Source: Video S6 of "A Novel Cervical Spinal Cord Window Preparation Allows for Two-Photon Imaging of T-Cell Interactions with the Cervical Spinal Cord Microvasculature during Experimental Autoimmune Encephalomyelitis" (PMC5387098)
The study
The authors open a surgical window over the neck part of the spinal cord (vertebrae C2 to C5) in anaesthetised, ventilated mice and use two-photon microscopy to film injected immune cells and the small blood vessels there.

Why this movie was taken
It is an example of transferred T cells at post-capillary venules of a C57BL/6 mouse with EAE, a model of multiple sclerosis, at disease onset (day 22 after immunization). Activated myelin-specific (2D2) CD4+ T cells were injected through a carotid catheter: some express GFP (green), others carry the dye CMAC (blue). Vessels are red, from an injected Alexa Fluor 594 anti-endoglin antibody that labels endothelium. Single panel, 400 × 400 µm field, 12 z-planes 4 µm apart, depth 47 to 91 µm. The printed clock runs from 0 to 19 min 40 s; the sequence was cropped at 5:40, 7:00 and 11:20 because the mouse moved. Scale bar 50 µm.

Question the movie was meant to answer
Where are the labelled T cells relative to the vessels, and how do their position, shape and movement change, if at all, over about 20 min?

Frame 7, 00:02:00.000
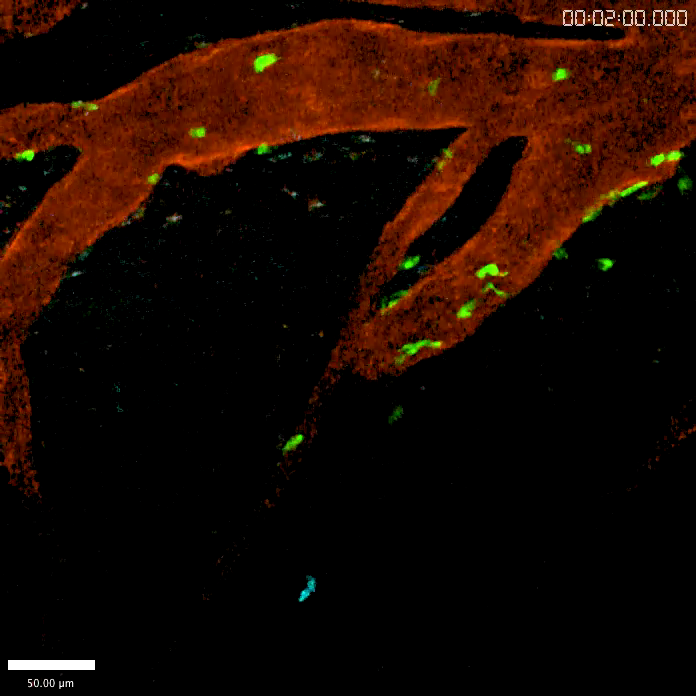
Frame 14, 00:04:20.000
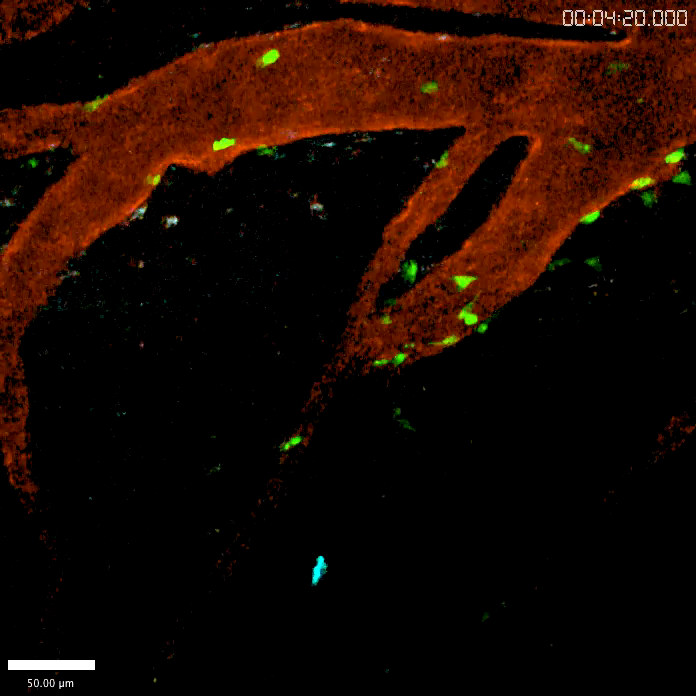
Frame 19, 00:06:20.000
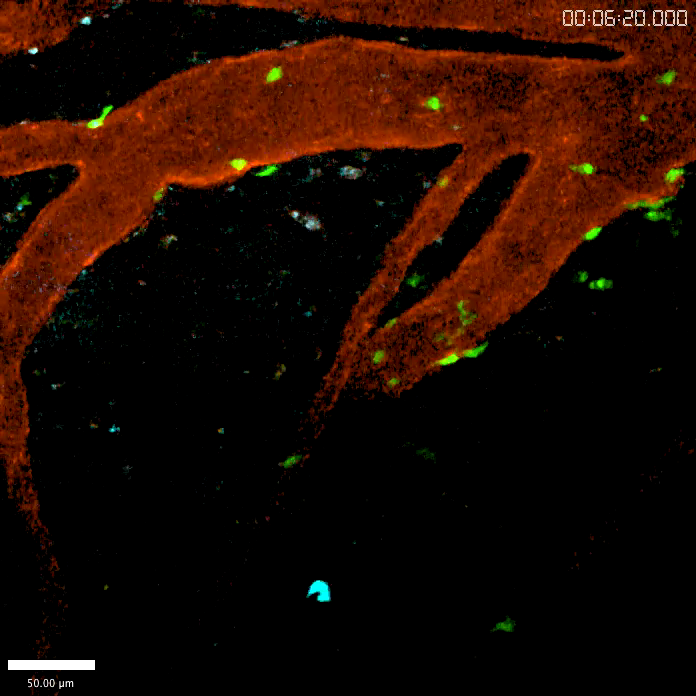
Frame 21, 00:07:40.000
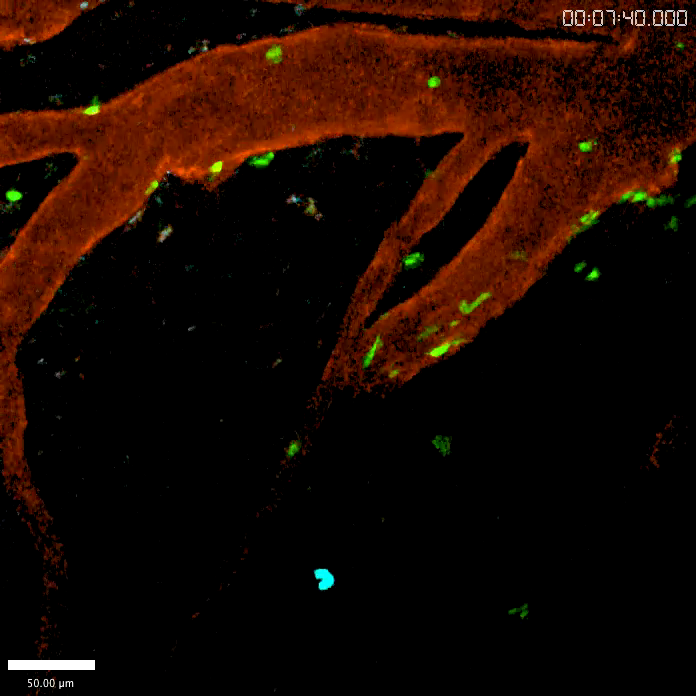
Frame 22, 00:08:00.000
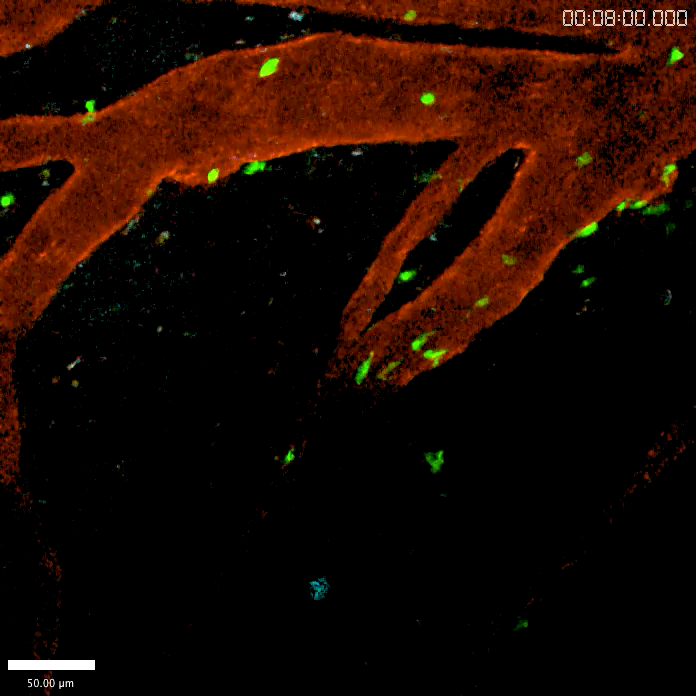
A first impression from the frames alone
A candidate exited cell leaves the wall and joins another GFP cell in the tissue. Seen: a spot within the wall at 0:40 straddles the edge at 1:20 and lies just outside from 2:00. A body can be followed outside the edge through 2:20-4:20, then moves outward until it touches a GFP cell already in the tissue (5:20-8:00). The notes treated the exit and the meeting as separate events; linking them would give one path from wall to contact. Inference: the second cell, or an unlabelled antigen-presenting cell beside it, may attract or hold newcomers. Chance meeting is possible.

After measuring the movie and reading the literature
Exiting T cell nears, then leaves, another
In one film, one T cell slipped out of an inflamed spinal-cord vein, came within a few micrometres of a T cell already outside, then seemingly turned back toward the vein; about ten minutes later another T cell body approached the same outside cell and seemed to stay.

The tests that would settle this cannot be run here: the movie is a rendered projection without depth, no antigen-presenting cell is labelled, and there is one pair in one animal. So attraction, by the second cell or by a hidden partner, is untested.

What is seen is one exit followed to one partner. After removing 17 near-copied frames and registering on the vessel, a spot within the red edge at 0:40-1:20 lies outside at 2:00 and 5.7 um clear at 2:20. It slides along the outer wall until 4:20, then nears the tissue cell: centre distance falls from 27.7 to 8.3 um. Two corrections matter. At 5:20 the gap is still 8 um; the cells are close only in the three usable frames from 6:20 to 8:00, and the 2.3-3.6 um gap never closes. And by 8:40 the newcomer is probably back near the wall, 14 um away. Dim frames 4 and 6 and two gaps of 60-80 s weaken the track.

Randomly turned versions of its steps reach 9.5 um in 22-38% of runs and the observed 8.3 um in 16-31%, so chance is not excluded. With the partner held still this falls to 2-11%: the partner's own wallward move helped. A second body approaches the same tissue cell from 15:00, merging with it in projection from 17:40 to the end. That approach is less easily random, 2-14%, but it was noticed after the fact and its origin is untracked. It goes against my preferred reading, ordinary scanning outside the wall, now about 58%.

A red/white non-GFP speck sits 10-15 um from the tissue cell in 18 of 37 frames, and at the same place in 12 of 28 frames of Video S2, same field, no green there. Away from vessels it is the most persistent spot in S2 at three thresholds; a looser comparison was less clear, and the S6 rerun failed. It could be a phagocyte, debris or collagen.

The event repeats in 0 of 5 other movies opened; in S7 a small cell instead leaves a large one. Figure 7 marks this tissue cell as moving outside the vessel but not its visitors; Figure 5 shows another field. Contacts of exited T cells with perivascular phagocytes are established, and shared exit hot spots are known in lymph nodes. What remains new is one traced exit and a second approach to the same cell.

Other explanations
1) A fixed local attractor, e.g. an unlabelled phagocyte, gathers T cells: 0.24. For: a red/white non-GFP speck at about (588,292), ~10-15 um from the tissue cell, in 18 of 37 S6 frames and 12 of 28 S2 frames, same position within ~2 um, with no green there in 28 of 28 S2 frames. With vessel edges and the corner capillary excluded, it is the most persistent spot in the S2 area at all 3 thresholds (0.64 v 0.46; 0.39 v 0.29; 0.29 v 0.14; 0 of 40,150 positions higher). Against: an earlier S2 comparison without that exclusion had 1.2% of positions higher; the S6 rerun gave no value because cell bleed-through masked the site (the S6 support is a check, 0.49 v 0.30); the speck is absent in about half the frames; identity unknown; visitor 1 left.
2) T cell-to-T cell attraction: 0.07. Two approaches to one cell, one brief; no signalling readout.
3) No clear cell pair path (track switch at dim frames or gaps): 0.1 as the main explanation.
4) Drift, splice or noise: 0.01; distances are within one frame.
Separately, about 0.3 that the two cells were at different depths; this can coexist with any of these.

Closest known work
Nearest opened: PMC5116921, a review: after extravasation T cells scan the abluminal surface and pial membrane and make contacts with phagocytes. Same: scanning and contact after exit. Differs: partner is a labelled phagocyte. Left as new: only one exit traced to a T-cell neighbour, with a second approach to it.
PMC9715433 (opened): several T cells cross lymph-node venules in sequence at hot spots, favoured where CD11c+ dendritic cells cover the wall. Other tissue, labelled partners.
PMC10151683 (opened): T-cell movement in inflamed spinal leptomeninges; says dynamics after extravasation remain unclear.
PMC4866325 (opened): skin CD4 T cells enter and leave clusters with antigen-presenting cells.
PMC9672103 (abstract only): mast cells create neutrophil exit hot spots.
PMC3582148: could not be opened.

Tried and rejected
Drift, duplicates and noise as cause: rejected. Contact at 5:20: rejected, 8 um gap. Newcomer held through 8:40: rejected if the track is right. Speck as GFP bleed-through: unlikely, present in S2 with zero green. Chance approach: not excluded for visit 1; visit 2 less easily explained. Depth: not testable.

